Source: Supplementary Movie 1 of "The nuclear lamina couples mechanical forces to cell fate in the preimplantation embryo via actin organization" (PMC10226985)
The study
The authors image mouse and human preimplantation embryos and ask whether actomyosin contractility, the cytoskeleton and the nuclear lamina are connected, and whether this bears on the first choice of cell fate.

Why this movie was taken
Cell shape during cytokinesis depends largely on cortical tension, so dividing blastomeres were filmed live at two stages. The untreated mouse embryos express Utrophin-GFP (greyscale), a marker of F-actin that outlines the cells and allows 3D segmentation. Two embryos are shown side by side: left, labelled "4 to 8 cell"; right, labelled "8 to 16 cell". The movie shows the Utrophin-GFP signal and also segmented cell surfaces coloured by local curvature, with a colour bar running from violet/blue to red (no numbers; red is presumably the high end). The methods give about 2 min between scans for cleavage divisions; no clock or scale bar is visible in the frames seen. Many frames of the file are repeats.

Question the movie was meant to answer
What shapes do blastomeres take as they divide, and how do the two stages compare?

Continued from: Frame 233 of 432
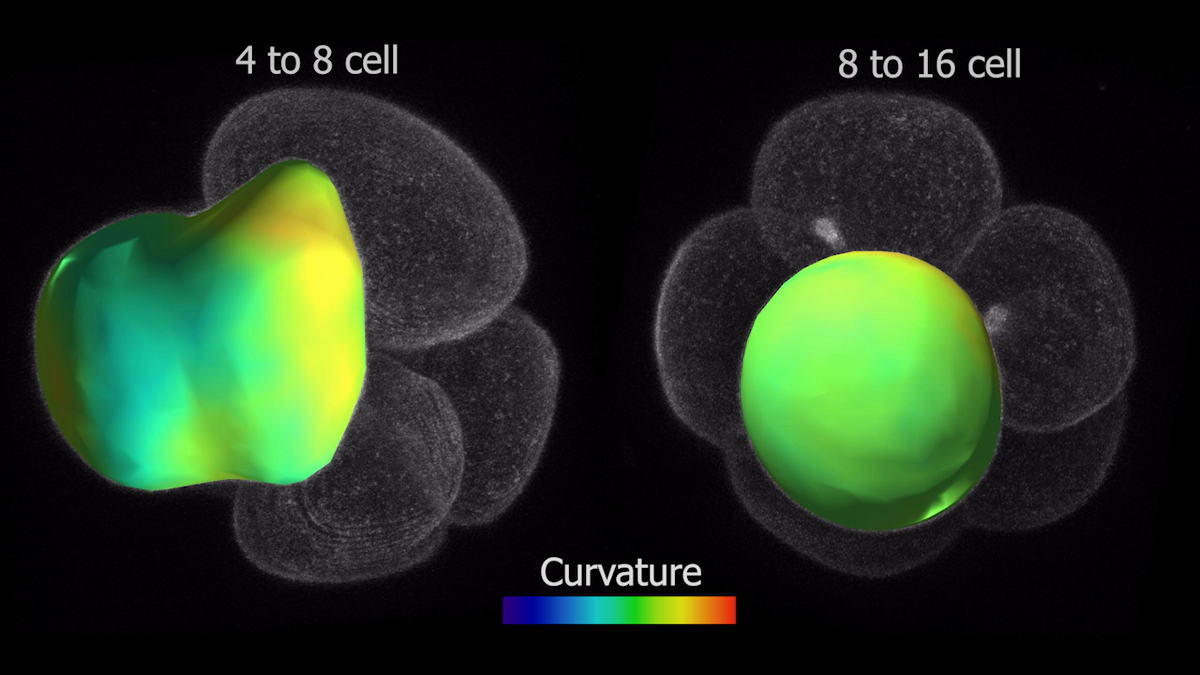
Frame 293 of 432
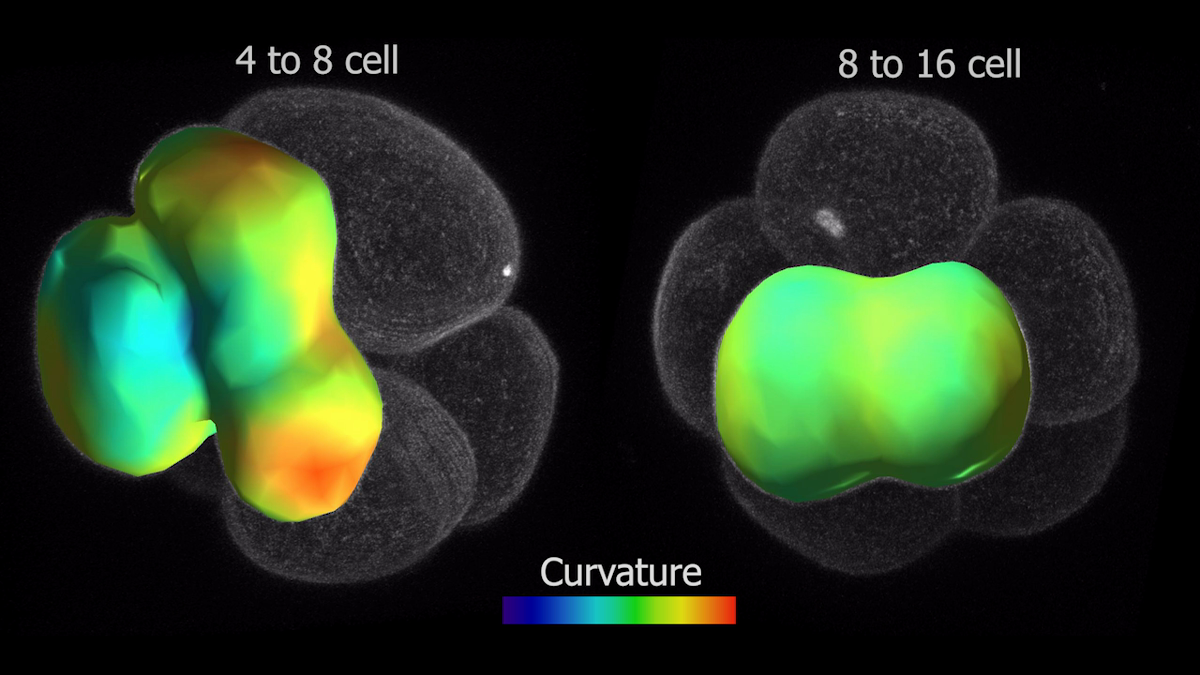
The 4-cell-stage daughter-to-be concentrates its deformation at its ends as it starts to pinch, while the 8-cell-stage mother furrows with almost even curvature. As the 4-cell-stage ring closes, the stretched half sharpens first at its upper end. Its lower end follows as the far flank begins to dent, and the dent then deepens into the secondary waist, leaving the lower lobe the most tightly curved. The other half reads much lower on the map.

In a cell at equilibrium, shared pressure would make a tighter lobe with equal tension empty into the broader one. The lower lobe's growth therefore suggests a weaker local cortex, or contraction at the waist driving cytoplasm into it faster than pressure can even out. The F-actin puncta seen at this flank in the first pass favour contraction.

The 8-cell-stage cell widens, flattens at its equator and forms a nearly symmetric dumbbell without comparable hotspots, so balanced polar tension remains a good explanation. High values also follow the concave waist of the 4-cell-stage half, probably reflecting its tight circumference, so curvature is not a direct tension map.

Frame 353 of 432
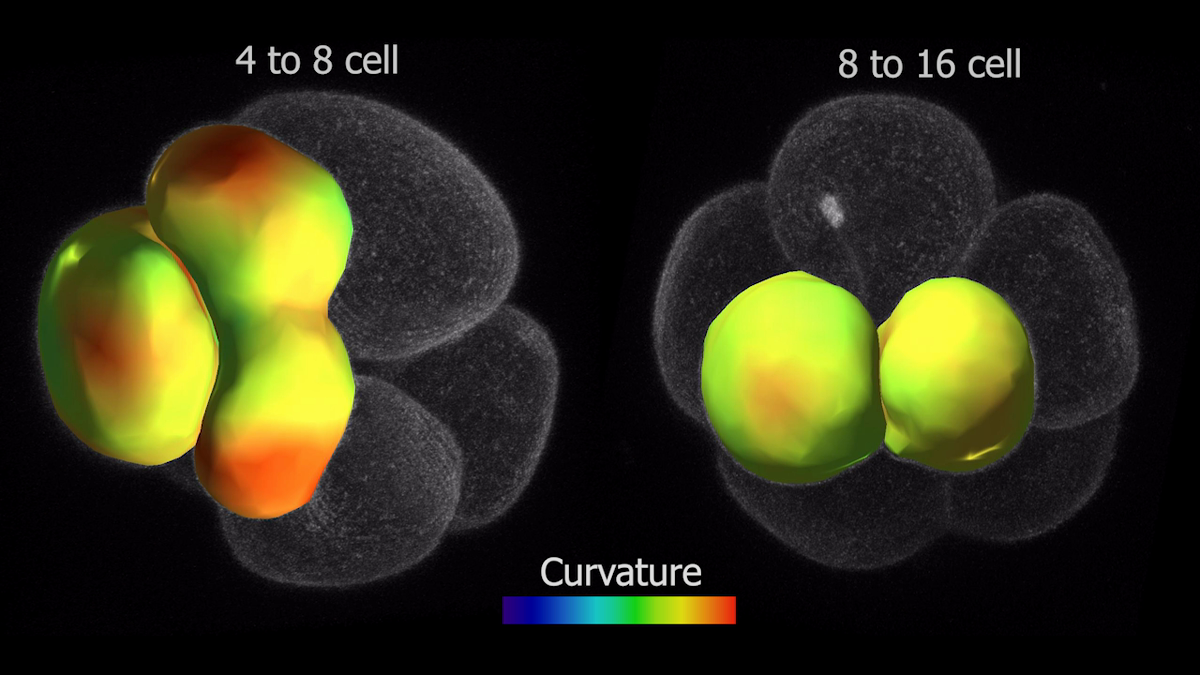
The 8-cell-stage cell completes its furrow and its two daughters begin to round up, while the 4-cell-stage daughter remains pinched. In the 8-cell-stage cell, the waist deepens before segmentation assigns the halves to separate cells; they start flattened along their contact, then become rounder with fairly even curvature, as expected if cortical tension is balanced, although neither is yet a sphere. The 4-cell-stage daughter sharpens its secondary waist to a crease that then eases slightly, and its lower lobe tucks toward its oval sister. High curvature covers most of that lobe, then retreats to its tip and persists at the opposite end, probably as contraction at the waist keeps cytoplasm in two lobes.

Curvature jumps across both pairs as each is split into two surfaces, more abruptly than the outlines change. Smaller daughters should curve more, but the jump probably also reflects surface-by-surface calculation, not a tension surge. The oval sister loses its low values in that same step, so those were probably not a truly flat face.

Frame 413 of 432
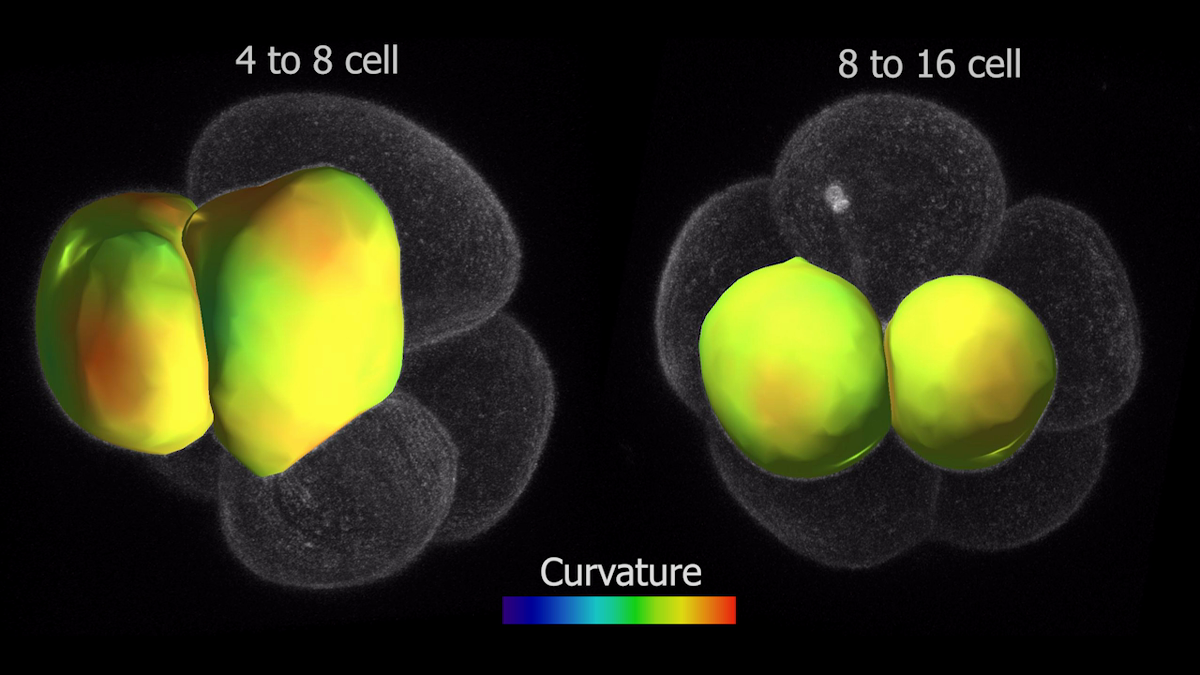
The 4-cell-stage daughter relaxes its pinch, and its curvature evens out as cytoplasm is redistributed. The waist holds, then opens in one abrupt step. As its flank bulges toward the neighbours, the high curvature at both ends weakens; the lower lobe narrows and loses most of its excess, while the upper end keeps a fading focus. Shared pressure would empty a tightly curved lobe once contraction stops holding fluid there. This favours waist contraction over a persistently weak lower cortex, though a local recovery of tension remains possible.

The cell then shortens and broadens, but stays faceted. The spread of curvature over its surface halves, coming close to that of the 8-cell-stage daughters, although its outline is less round. Its lower-curvature side lies along the oval sister, whose own uneven pattern persists, so cortical rounding is incomplete. The sharp lower tip finally reads only moderate curvature, suggesting that the map smooths fine features.

The 8-cell-stage daughters remain rounded and comparatively even. One small point near the upper neighbour persists without a curvature hotspot and without a matching point in the F-actin outline, so it is probably a segmentation error.

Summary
Blastomeres divide by tightening an actomyosin ring, while tension in the remaining cortex resists bulging and rounds the cell. Utrophin-GFP follows F-actin but does not measure that tension. The movie plays one division per stage three times: as F-actin (frames 1–81), segmented surfaces (87–167) and curvature (173–413). Each pass holds the same 13 distinct scans, about 24 min at the stated 2 min interval.

The 4-cell-stage mother starts broad and faceted. As it furrows, the half nearest its neighbours stretches along the furrow (114, 233), then pinches at a second waist that begins before the halves part (134, 293). F-actin puncta gather at this waist (41–61). It lasts roughly 6–10 min and opens within one scan (68, 154, 373), and the cell shortens from 2.5 to 1.4 times as long as wide. Its sister remains a fairly compact oval.

The 8-cell-stage mother stays nearly spherical, forms a nearly symmetric dumbbell (134, 293) and gives two rounded daughters, one slightly larger (154, 353). Probably its cortex is more evenly tense, so pressure from the ring deforms it less; whether it is tenser is not shown.

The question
The movie answers the shape question clearly for these two cells, and only partly for the stages in general. The 4-to-8 division is irregular: frames 114 and 233 show the stretched half, 134 and 293 the secondary waist, and 413 the incomplete rounding. The 8-to-16 division is smooth: frames 87 and 233 show the round mother, 134 and 293 the dumbbell, and 154 and 413 the rounded daughters. Curvature agrees: its spread over the mother, leaving out two patches that look like mapping artefacts, is about three or more times wider at 4 cells. Its steps at splitting are also partly computational. One division per stage, unmatched phases and different cell sizes limit generalisation.

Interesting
First, the 4-cell-stage daughter makes and loses a waist roughly perpendicular to the furrow (frames 134–154). F-actin puncta at its flank are several-fold denser than elsewhere on the cell and vanish as it opens (41–68), so an unstable patch of cortical contraction is the best candidate. Confidence in the shape change is high and in the cause moderate, since folded membrane and a neighbour's rounded end beside the waist could contribute. Imaging myosin II, with local laser ablation or optogenetic inhibition at the waist, would test it.

Second, the lower 4-cell-stage neighbour changes from angular (1) to rounded (154). Possibly it is entering mitosis, so 4-cell-stage cortices can round and cell-cycle phase may explain part of the stage difference. It does not furrow in the movie. Confidence is moderate; a chromatin marker and phase-matched micropipette aspiration would test this.

Third, the simple reading of a tenser 8-cell cortex conflicts with pipette measurements, in which surface tension falls from the zygote to the 8-cell stage before compaction (PMC8982894). Tension might rise specifically during division, or evenness, smaller size and fewer local contractions might matter more than strength. Confidence in any one of these is low. Aspirating blastomeres of both stages at matched mitotic phases, with myosin imaging, would separate them.

